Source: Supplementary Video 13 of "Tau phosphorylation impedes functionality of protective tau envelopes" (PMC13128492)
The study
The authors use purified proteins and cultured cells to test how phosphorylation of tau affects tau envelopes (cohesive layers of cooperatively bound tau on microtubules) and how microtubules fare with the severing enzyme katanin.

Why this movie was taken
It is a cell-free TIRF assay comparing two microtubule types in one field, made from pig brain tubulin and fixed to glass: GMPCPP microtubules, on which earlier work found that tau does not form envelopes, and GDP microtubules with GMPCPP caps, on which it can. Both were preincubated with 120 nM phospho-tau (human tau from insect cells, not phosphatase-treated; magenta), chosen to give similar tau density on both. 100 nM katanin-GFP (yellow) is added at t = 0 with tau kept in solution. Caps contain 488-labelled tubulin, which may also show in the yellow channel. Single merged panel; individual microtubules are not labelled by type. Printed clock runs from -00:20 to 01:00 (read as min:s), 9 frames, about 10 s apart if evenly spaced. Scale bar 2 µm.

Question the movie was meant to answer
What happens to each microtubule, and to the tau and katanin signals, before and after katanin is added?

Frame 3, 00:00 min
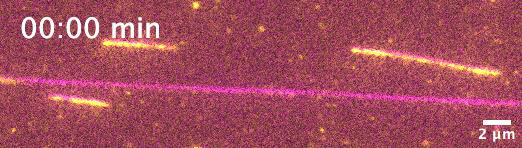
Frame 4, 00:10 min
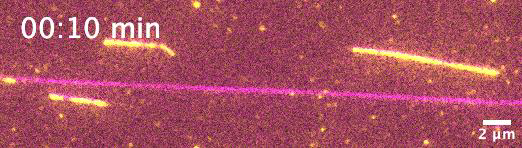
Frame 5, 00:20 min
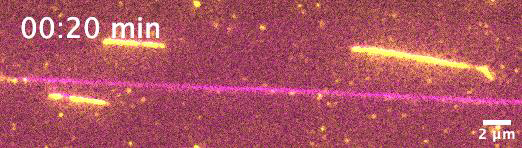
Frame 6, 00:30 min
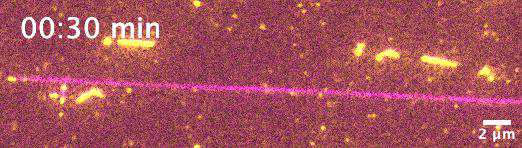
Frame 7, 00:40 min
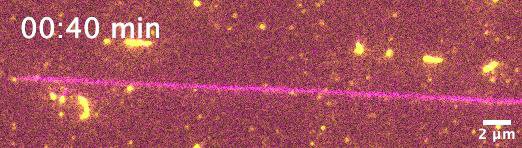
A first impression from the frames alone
A tau-rich island about 1 µm long excludes katanin and outlives the lattice on both sides. Frames: this stretch lacked 488 signal and had the brightest tau on its microtubule before katanin. It stays katanin-poor from 00:00, survives as a rod of about 1.3 µm that swings upright at 00:30, and is still present at 00:50 after the flanking pieces have mostly gone. Inference: it may be a short GDP segment between GMPCPP pieces, with its own envelope. If so, protection is local, switches over roughly the resolution limit, and needs no long lattice. This is an internal control because both lattice types share one filament, katanin dose and tau supply.

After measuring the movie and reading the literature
Short tau-coated microtubule segment outlasts its severed neighbours
On one of three short microtubules, a tau-coated stretch of roughly half to one micrometre between labelled ends took up less of the cutting enzyme katanin and outlasted its neighbours by 10–20 seconds, probably because it is ordinary (GDP) lattice between GMPCPP ends, an arrangement the authors already draw for another movie.

Katanin cuts microtubules, and tau packed into an envelope keeps it off. Tau is thought not to form envelopes on GMPCPP lattice but to form them on GDP lattice. The first reader saw, on one short filament, a tau-rich island that excluded katanin and outlived the lattice on both sides.

What cannot be tested comes first. This is one island on one of three short filaments. There is no nucleotide marker, raw channel or measure of tau turnover, and no tau-free GDP lattice for comparison. Complete exclusion is not shown either: a blurred gap with some katanin signal in it fits better than an empty one in all five frames. Tau before katanin is only marginally higher than on the right flank. The survival margin is one or two frames, because a coated piece of the right flank lasts to 00:40.

What is seen is still solid. Before katanin the island is a hole in the 488 label about half a micrometre wide. When katanin arrives the same place takes up less of it: relative to tau, 0 of 21 other windows on two filaments are as low. At 00:30 the flanks break and the island swings upright, tau-rich in the middle, with katanin at both ends. Its tau remains well above background to 00:50 and is lost in it at 01:00.

The simplest explanation is a short GDP core between labelled GMPCPP caps, which matches how these microtubules were made. An overlapping filament should have nearly doubled the tau, which is not seen. Dim-488 stretches elsewhere were coated and lost, though 488 did not predict katanin consistently on the right filament.

Video 14, with dephospho-tau, has one clearer case among about eleven filaments: a centre of about 3.5 µm loses both coated ends and persists as a tau rod until 00:50. The authors recognise that geometry, drawing its centre as GDP and its ends as GMPCPP. They also show short envelopes outliving uncovered lattice on taxol microtubules, and state that GDP microtubules collapse soon after losing their caps, which fits the island's disappearance.

What is left as new is small: one shorter, phospho-tau example that Fig. 5a crops out. It agrees with protection being local, but it sets no minimum length and does not show that an envelope is the cause here. Measuring lifetime against GDP-segment length in the raw fields would settle it.

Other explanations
1) Unlabelled or weakly labelled GMPCPP that escaped by chance, about 10%. Dim-488 stretches on the right filament (20-25) and the tip of the top one (10-20) did load katanin (103-168 and, on the top, 72-133 in frames 3-4) and were lost. Weak control: their tau is lower or equal, and labelling is not zero.
2) Second overlapping filament, about 5%: would predict nearly doubled tau and no hole in 488. Tau is only 1.0-1.4 times the flanks before katanin and similar to the long GDP microtubule.
3) Annealed filaments with a lattice break, about 3%: a gap in tubulin should not hold full tau or swing as a rod.
4) Registration or display artefact, about 2%: the tau-katanin offset is about 2 px across the filament, whereas the gap is along it, repeats in five frames and is followed by a rod. Compression blocks do blur frames 7-8.

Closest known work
PMC13128492 (opened, source) is nearest. Same: GDP segment between GMPCPP pieces outliving them (Extended Data Fig. 8a), and local envelope protection within one filament, including phospho-tau (Extended Data Fig. 9a). Left as new: one phospho-tau example on a GDP segment of about 0.5-1 µm instead of about 3.5 µm with dephospho-tau.
PMC13619133 (opened): states tau envelopes do not form on GMPCPP but do on GDP lattice; no katanin assay in passages read.
PMC9589210 (opened): tau patches on GDP lattice of dynamic microtubules; no katanin assay in passages read.
Siahaan 2019 and 2022 and Tan 2019 are known only as citations; my searches did not return them, so an earlier short-segment example there is not excluded.

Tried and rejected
Complete exclusion in the gap: rejected as the better fit, since residual signal fits better in all five frames. 488 dimness as a general predictor of katanin: correlation 0.64 and 0.56 on this filament, but -0.38 and 0.31 on the right one, so not used. Tau level as a predictor of lower katanin on this filament: weak (-0.07, -0.32). First profiles of the right, top and long microtubules used wrong coordinates and were redone. The top filament was left out of the 21-window test because the printed clock covers most of it. Uncorrected blue-channel object lengths merged objects and were dropped. Automatic rod detection in Video 14 found only one small object, so its rod length is read from profiles and panels.

